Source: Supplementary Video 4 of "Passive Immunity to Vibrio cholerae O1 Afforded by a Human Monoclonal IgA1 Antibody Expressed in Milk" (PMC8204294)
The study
The authors made transgenic CD-1 mice intended to secrete ZAC-3, a human dimeric IgA1 directed against the core/lipid A region of V. cholerae O1 lipopolysaccharide, into their milk. They test the milk, and stomach contents of pups that suckled it, on the bacteria.

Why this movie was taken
It is the antibody-treated half of a liquid motility assay; a separate movie shows the control. Mid-log V. cholerae O1 classical Ogawa strain O395, carrying a plasmid for constitutive mCherry (shown in grey; marks the bacteria), is in LB with a 1:100 dilution of stomach homogenate from a 4- to 5-day-old pup nursed by a ZAC-3 dam. Single panel. Two 10 s clips are joined, labelled 0 min and 5 min after treatment, 10 frames each (about 1 s apart), so there is a time jump between them. No scale bar is given.

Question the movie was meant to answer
How do the bacteria behave in this homogenate, in each clip, and does anything differ between the two time points?

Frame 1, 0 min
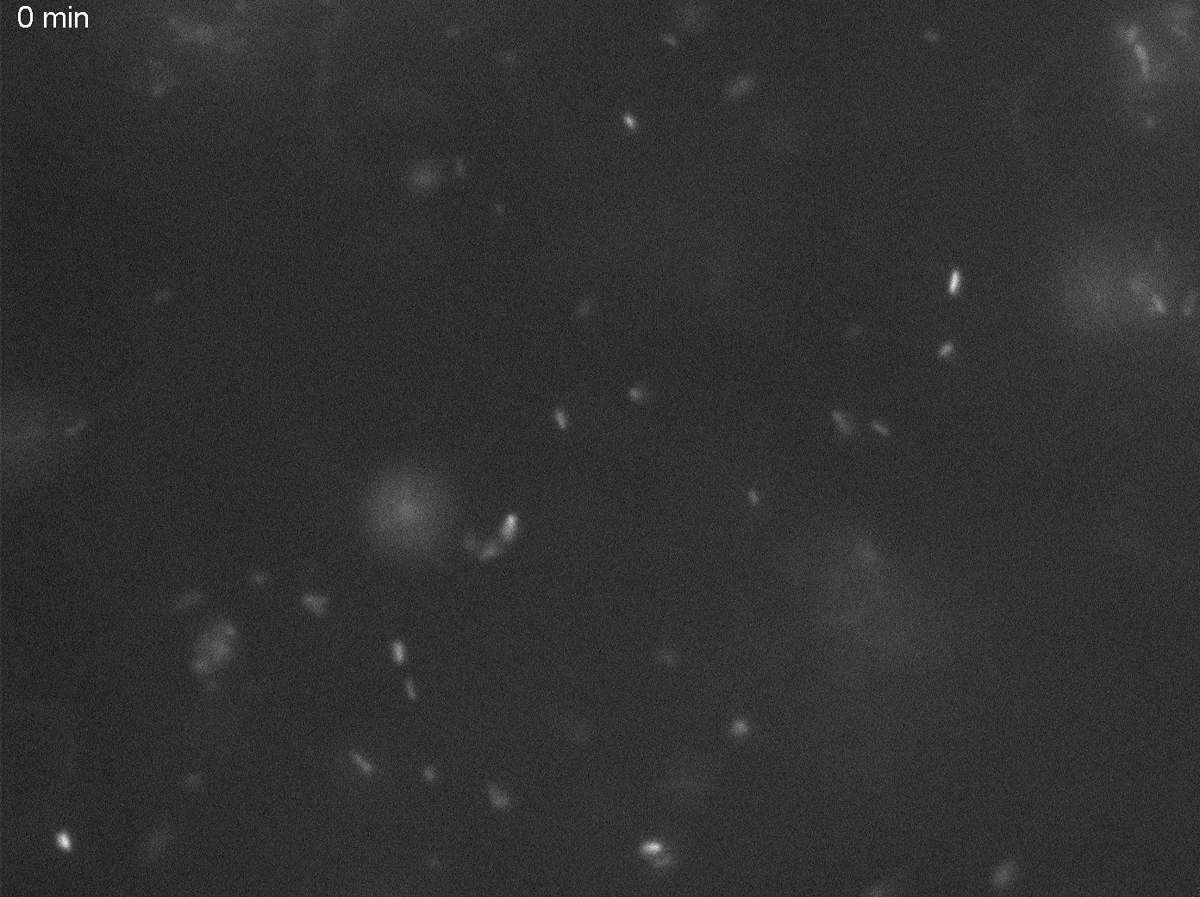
Each mCherry-marked rod is a *Vibrio cholerae* cell, normally a fast swimmer driven by one polar flagellum whose rotary motor runs on sodium ions. A membrane sheath continuous with the outer membrane covers that flagellum, and in O1 strains LPS is present on the sheath as well as the cell body (PMC7175336). An antibody against core/lipid A could therefore act on the propeller and the cell surface alike. Dimeric IgA has four antigen-binding sites, so it could also bridge neighbouring cells; in other work, the IgG version of ZAC-3 stopped over 90% of O1 cells within 5 min and agglutinated them (PMC5749738). The experiment asks whether ZAC-3 that has passed through a pup's stomach can still do this.

At the nominal start, most bacteria are dispersed as single rods at different depths, and many have crisp outlines, so they are nearly still. A few cells are probably already swimming: faint, thin curved trails near the upper and left edges, the longest about seven cell lengths, look like cells that moved during the exposure. A few cells already touch: a short chain of about three and a compact cluster of several. These could be early cross-linking or cells stuck to homogenate, and end-to-end pairs may simply be dividing. The large diffuse glows are out-of-focus bacterial clumps or fluorescent homogenate material; one frame cannot say which.

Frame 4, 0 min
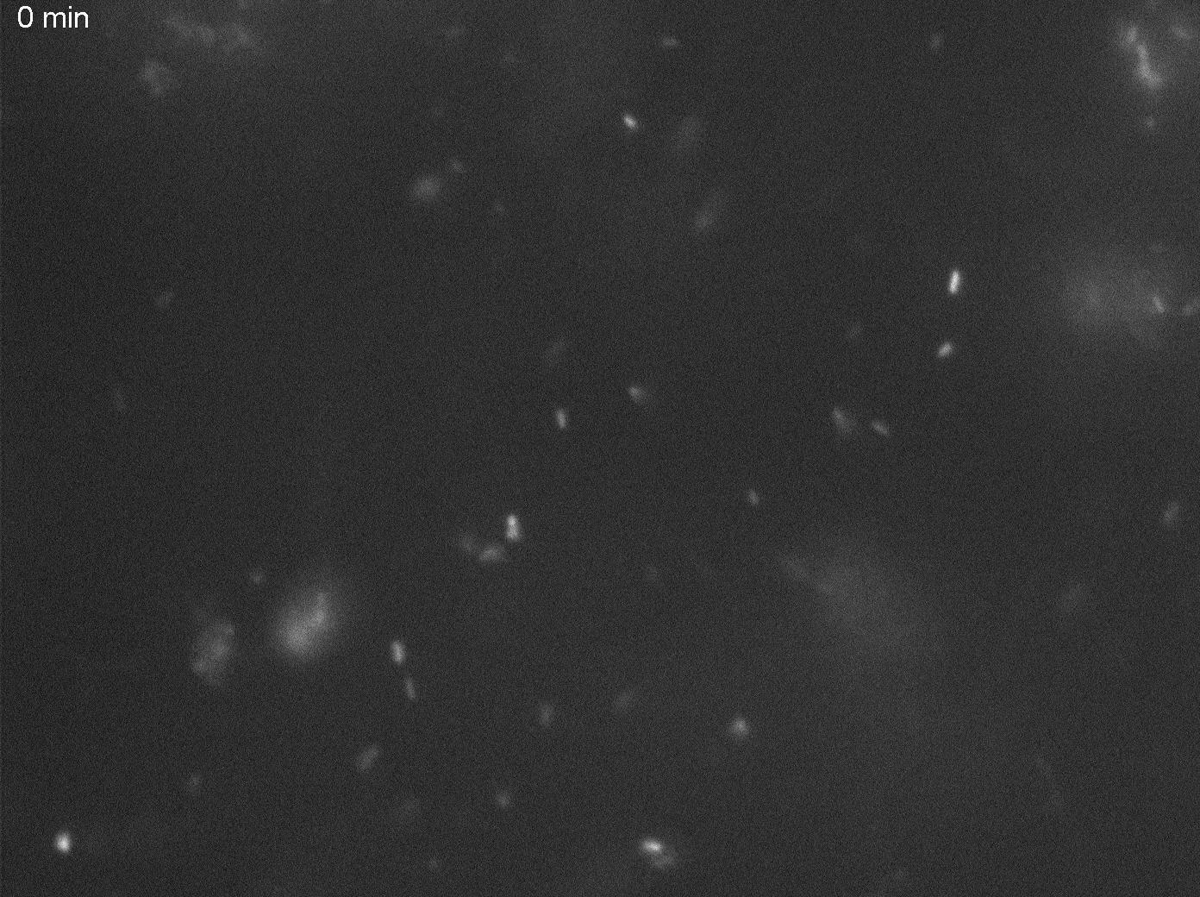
Most *V. cholerae* are not swimming, but a few still are. A faint trail about fifteen cell lengths long sweeps gently across the upper left for a single frame, and shorter trails appear along the right side a second later. Their speed, curvature and lack of a shared direction fit flagellar propulsion. Most sharply focused rods hold position and angle for about 3 s, with so little jitter that many are probably stuck to the glass or to sticky material, which makes their stillness weak evidence of antibody arrest. Several fainter, out-of-focus cells shift the same way together, as slow fluid flow would carry them.

The large glow beside the three-cell chain moves in the same general direction as the drifting cells, quickly after a slow start, and passes over a small V-shaped group. The rod-like texture that appears in it belongs to that group, so the nature of the glow stays open. The group swings upright as the glow arrives, so its rods are held but not rigidly; passing fluid or contact could have turned them. Dimeric IgA or sticky homogenate could both make such a hinge.

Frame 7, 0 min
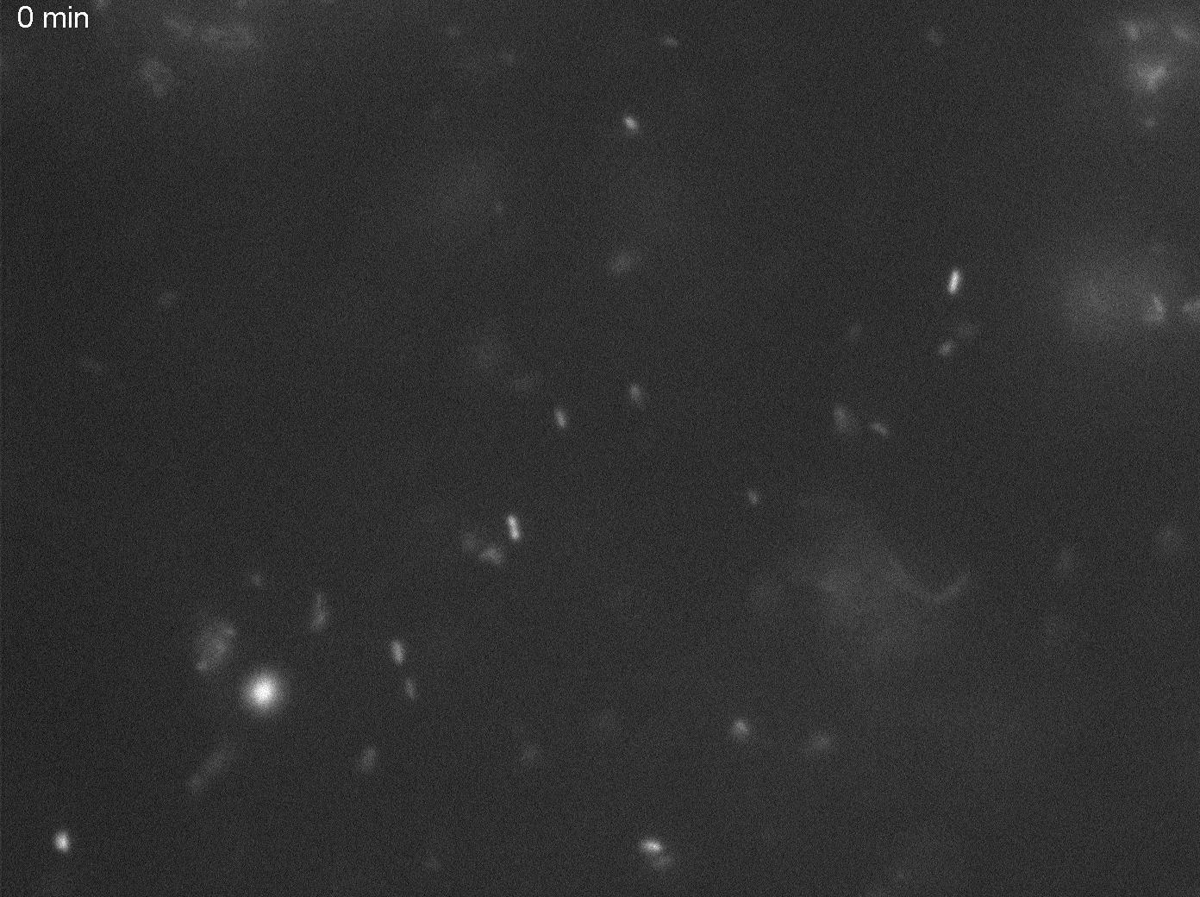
A small fraction of *V. cholerae* keeps swimming in this interval, so any arrest by ZAC-3 is incomplete. Faint trails several cell lengths long appear in every frame. A straight one beside the large diffuse glow on the right is followed a second later by a longer curved one from nearly the same place, probably one cell on a bending path. Another trail, below the stationary clump, meets a faint spot that has been there since the first frame, so that spot is a stuck cell. Curved paths at odds with the common drift favour flagellar propulsion. Meanwhile, the in-focus rods stay in place, probably attached, so they tell us little about motor function.

The travelling glow leaves the V-shaped group in place, so the two did not join. It drifts with other blurred objects and alternates between round and elongated, perhaps tumbling; a dense bacterial clump or fluorescent homogenate material both remain possible. In the mass at the upper right corner, rods that lay in a line fold into a compact V within about 3 s. They are probably linked flexibly there, but no new cell is captured.

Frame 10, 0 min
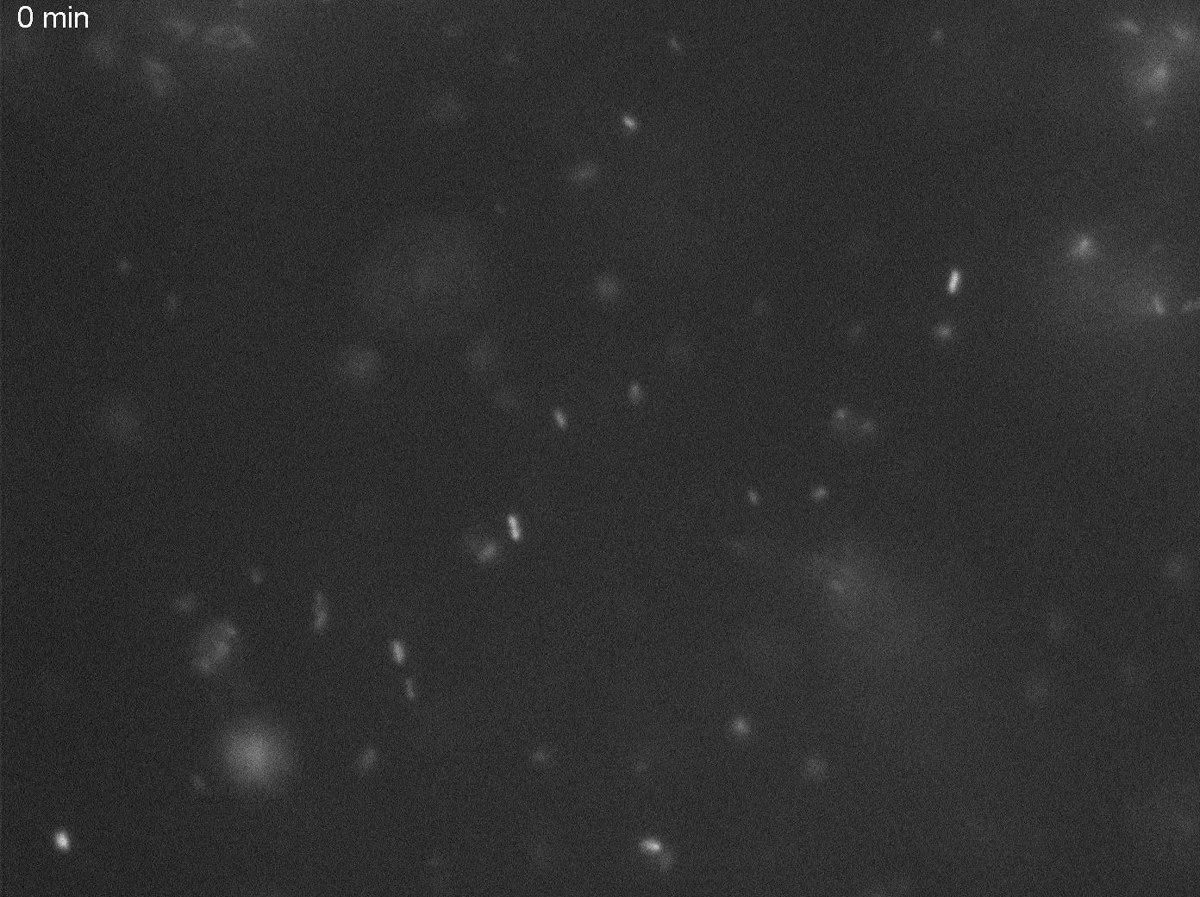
By the end of the 0 min clip, passive transport explains most of the visible *V. cholerae* motion. The blurred cells and the bright glow shift together, then slow and change direction together in the last second, as flow in the fluid would make them do. Self-propelled cells would each take their own path. The glow also broadens and dims as it leaves the focal plane, so it is not breaking up.

A last faint trail leads away from the stuck cell below the stationary clump, on the far side from the trail of a second before. The swimmer therefore probably passed over that cell and carried on. No clear trail follows in the final two frames. The clumps neither grow nor visibly capture cells. One faint rod beside the mid-height pair turns, blurs and moves closer to its neighbour without clear contact.

This is the baseline for 5 min: mostly attached or drifting cells, a few probable swimmers in most of the earlier frames, and small clumps. Rapid ZAC-3 arrest is possible, but adhesion alone could look similar.

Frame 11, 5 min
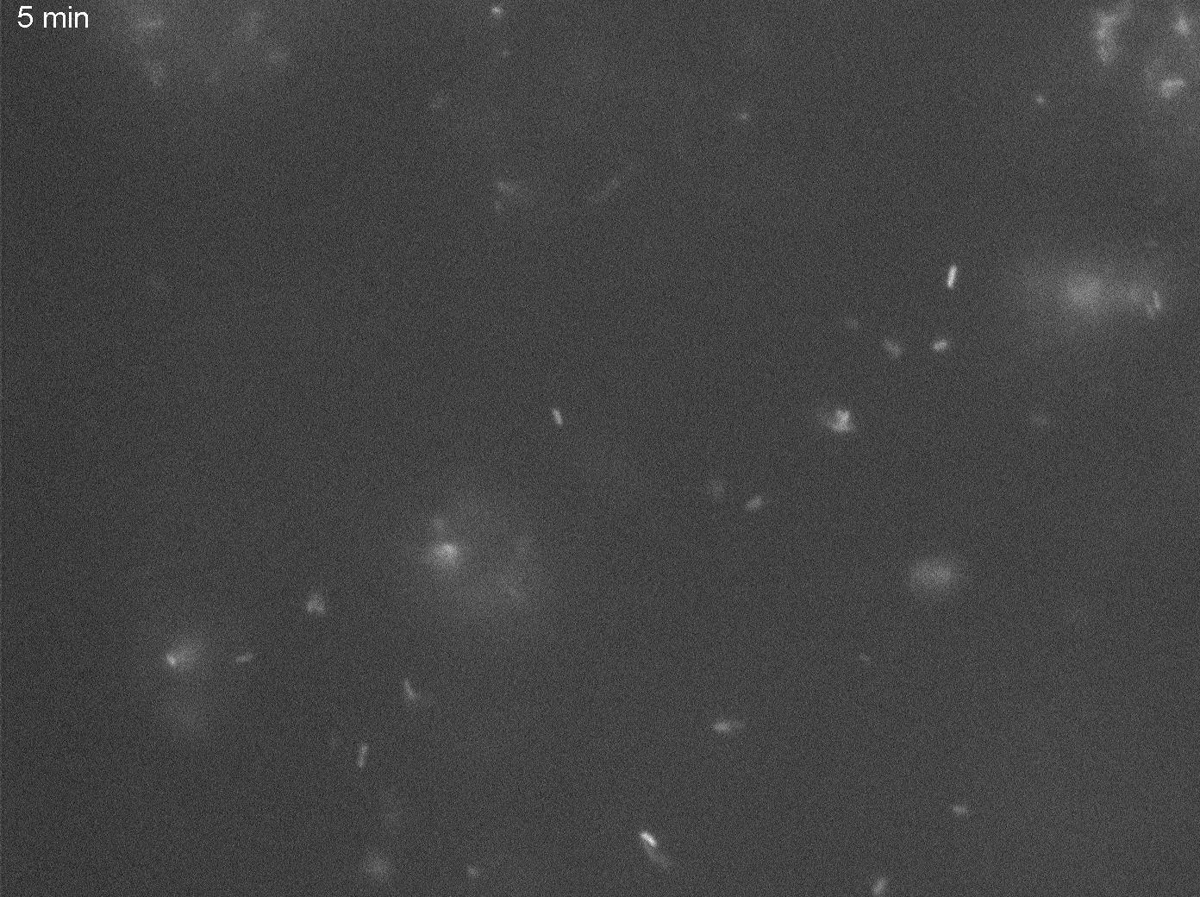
Over the unrecorded five minutes, *V. cholerae* seem to have shifted modestly from dispersed single cells toward clusters, as dimeric IgA cross-linking would predict. Several rods keep nearly the same place and angle, which shows this is the same field and supports the earlier reading that they are attached. Other rods have gone, and fewer blurred single cells fill the fluid; the background is brighter now, which could hide a few faint ones. The two faint cells of the mid-height group have become one bright, compact cluster about a cell length across, perhaps two or three cells. The mass at the upper right corner has been rearranged into crisp rod-like pieces.

Elsewhere, earlier groups are no longer recognisable. A broad glow with a bright core lies where the three-cell chain was, and a smaller glow with a rod-sized bright spot lies near the site of the several-cell clump. These could be aggregates that settled there or were carried in. ZAC-3 could be bridging LPS on adjacent cells, but settling, drift and a slight focus change could also redistribute cells and sharpen clumps that already existed. Clump growth was not filmed. One faint elongated streak in the upper half might be a swimmer, so this single frame does not show complete arrest.

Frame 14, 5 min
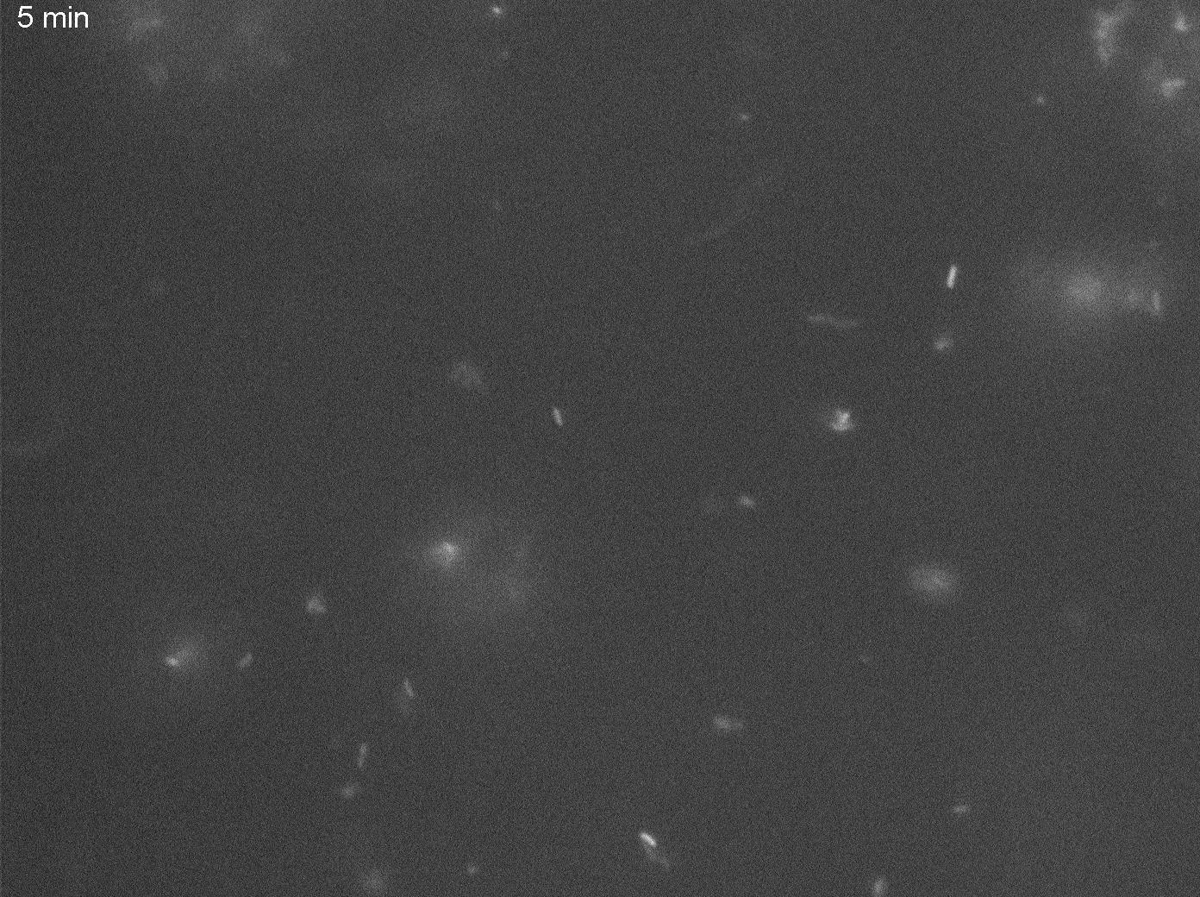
A motile fraction of *V. cholerae* persists at 5 min, so ZAC-3 has not arrested every cell. Faint curved streaks, several cell lengths long, appear in the upper half in different directions from second to second and lie close enough together to be one or two cells looping. This strengthens the earlier tentative swimmer. Paths this varied, beside motionless rods, fit flagellar propulsion better than shared flow.

Two other unattached cells are probably only carried: one slides past the compact cluster and a blurred one past the central rod, both toward the left at about one to two cell lengths per second. Their long outlines are probably partly movement during the exposure. Others are held but not rigid. The rod beside the lower-left glow swings by about 30 degrees and another below the compact cluster turns much further almost in place. They are probably tethered at one point, turned by a working motor or by Brownian motion. The blurred clump to the right also changes shape, perhaps slowly tumbling.

The clusters keep their size and place. One faint cell passes within about a cell length of a lower attached rod and slides on, so no capture is seen. Cross-linking, if it occurred, largely preceded this clip.

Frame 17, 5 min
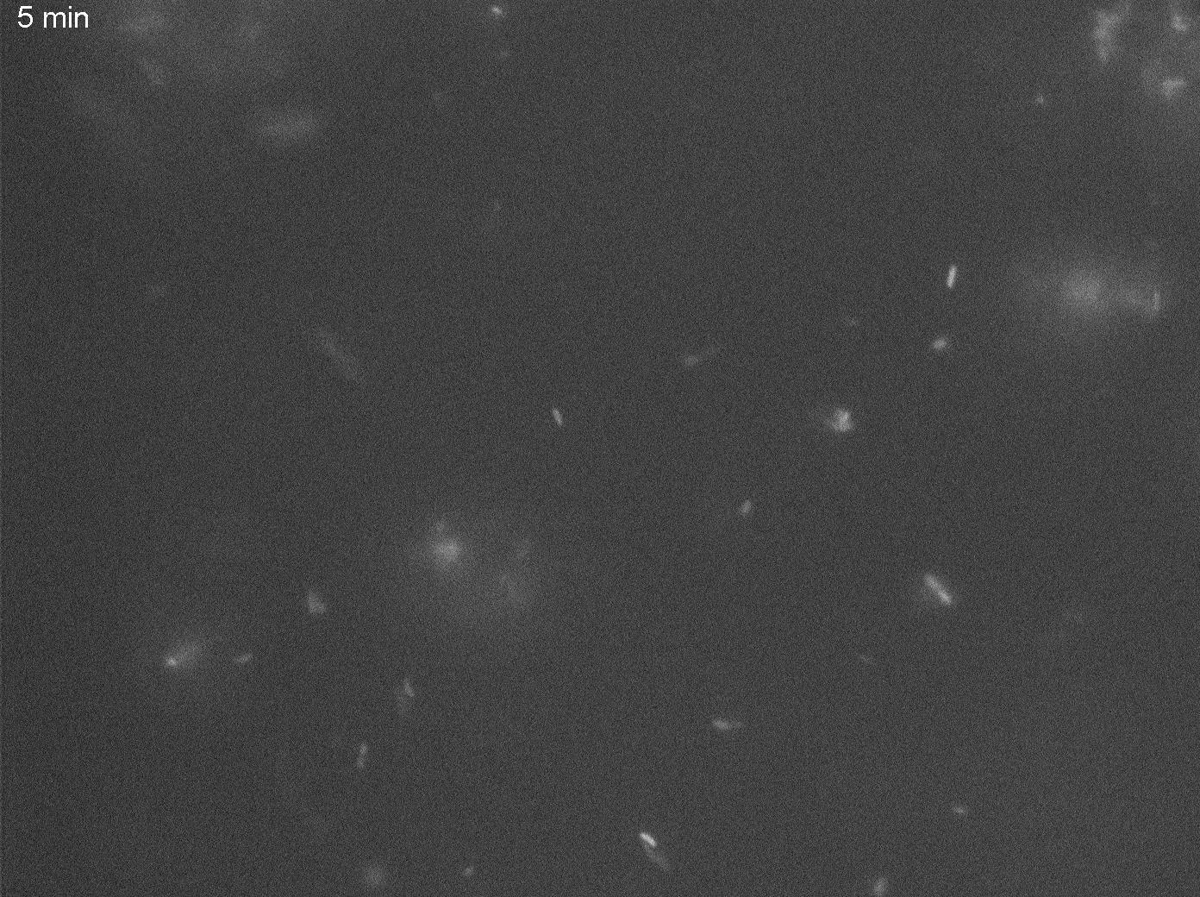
Slow flow, more than swimming, is carrying the unattached *V. cholerae* in this interval. The cell that slid past the compact cluster, the faint elongated object beyond the central rod and a large blurred glow farther up all travel the same way, toward the left, speeding up to roughly two cell lengths per second. Free O395 cells in buffer average 94 µm/s in other work (PMC8478464), tens of cell lengths per second. The elongated object turns and briefly looks bent, probably tumbling as it drifts.

The long, curved streaks in the upper half are gone. One weak exception lies near a lower attached rod: a faint cell drifting down and left there gives way to a faint arc about four cell lengths long, leading back up against its earlier course. That may be a cell under its own power, though the arc is very dim.

The blurred "clump" on the right comes into focus as a straight end-to-end pair, more likely a dividing cell than antibody-bridged cells. The rod below the compact cluster still pivots in place, consistent with one tether point, though sampling once per second cannot separate motor rotation from Brownian turning. Established clusters neither grow nor clearly capture cells, so ongoing cross-linking is not shown.

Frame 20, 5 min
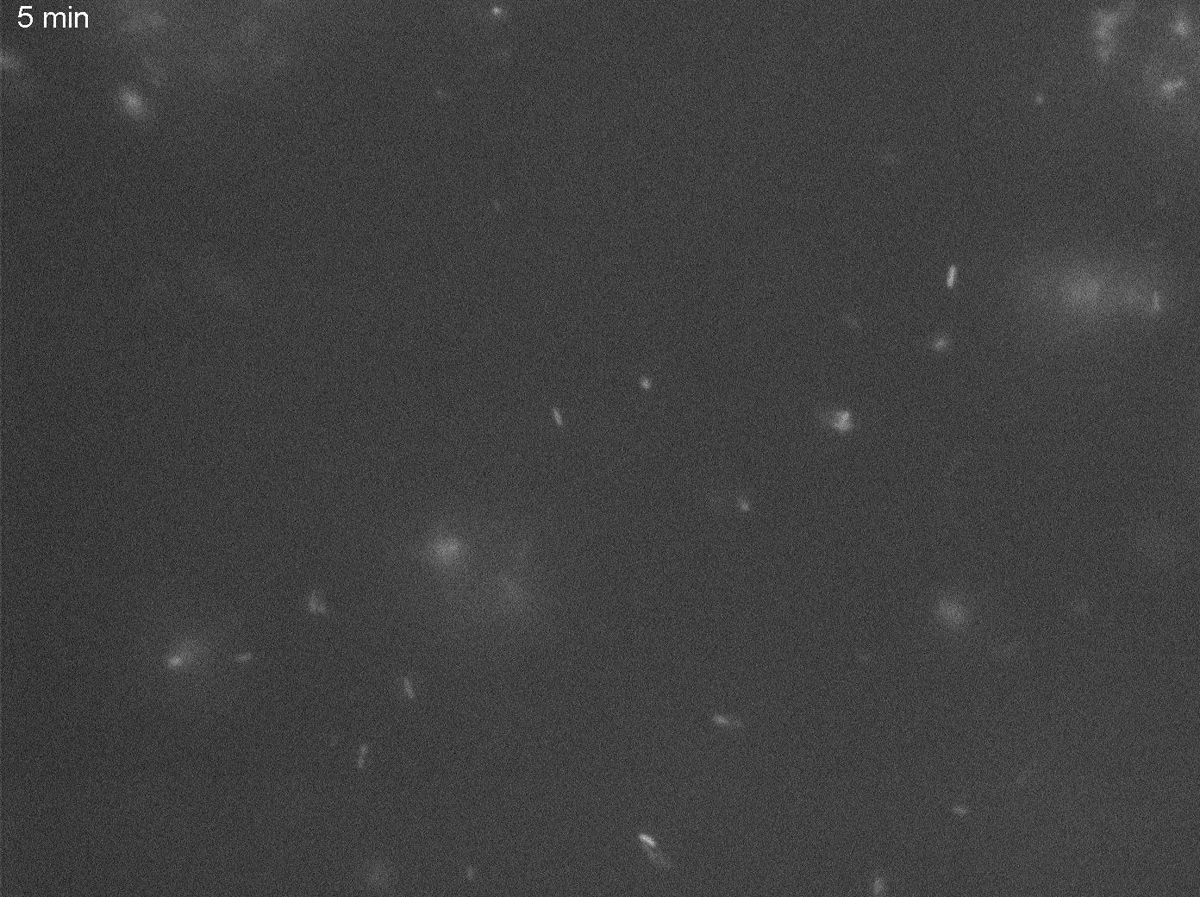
By the end of the 5 min clip, no *V. cholerae* cell is clearly swimming. Most unattached cells still drift left, the crisper ones about half a cell length to one per second and the large blurred glow about two. That spread fits sheared flow, slower near the glass, rather than differing motors. Their changing outlines fit passive tumbling: the elongated object beyond the central rod alternates long and round, and the cell that slid past the compact cluster slows and shrinks to a spot, probably end-on.

The end-to-end pair does not join this drift but tips, slips about a cell length the other way and blurs out of focus, so it may be loosely tethered. A faint cell near a lower attached rod moves slightly to the right, blurs and fades without touching it, so it gives no evidence of capture. The clusters keep their size; the small V-shaped group only rocks and settles back.

Across both clips, most cells are stuck or carried. At 5 min there are fewer free cells and one former pair is a compact cluster, consistent with IgA cross-linking during the gap, but trails in each clip show that a few cells probably still swim. Only the control can separate ZAC-3 arrest from adhesion.

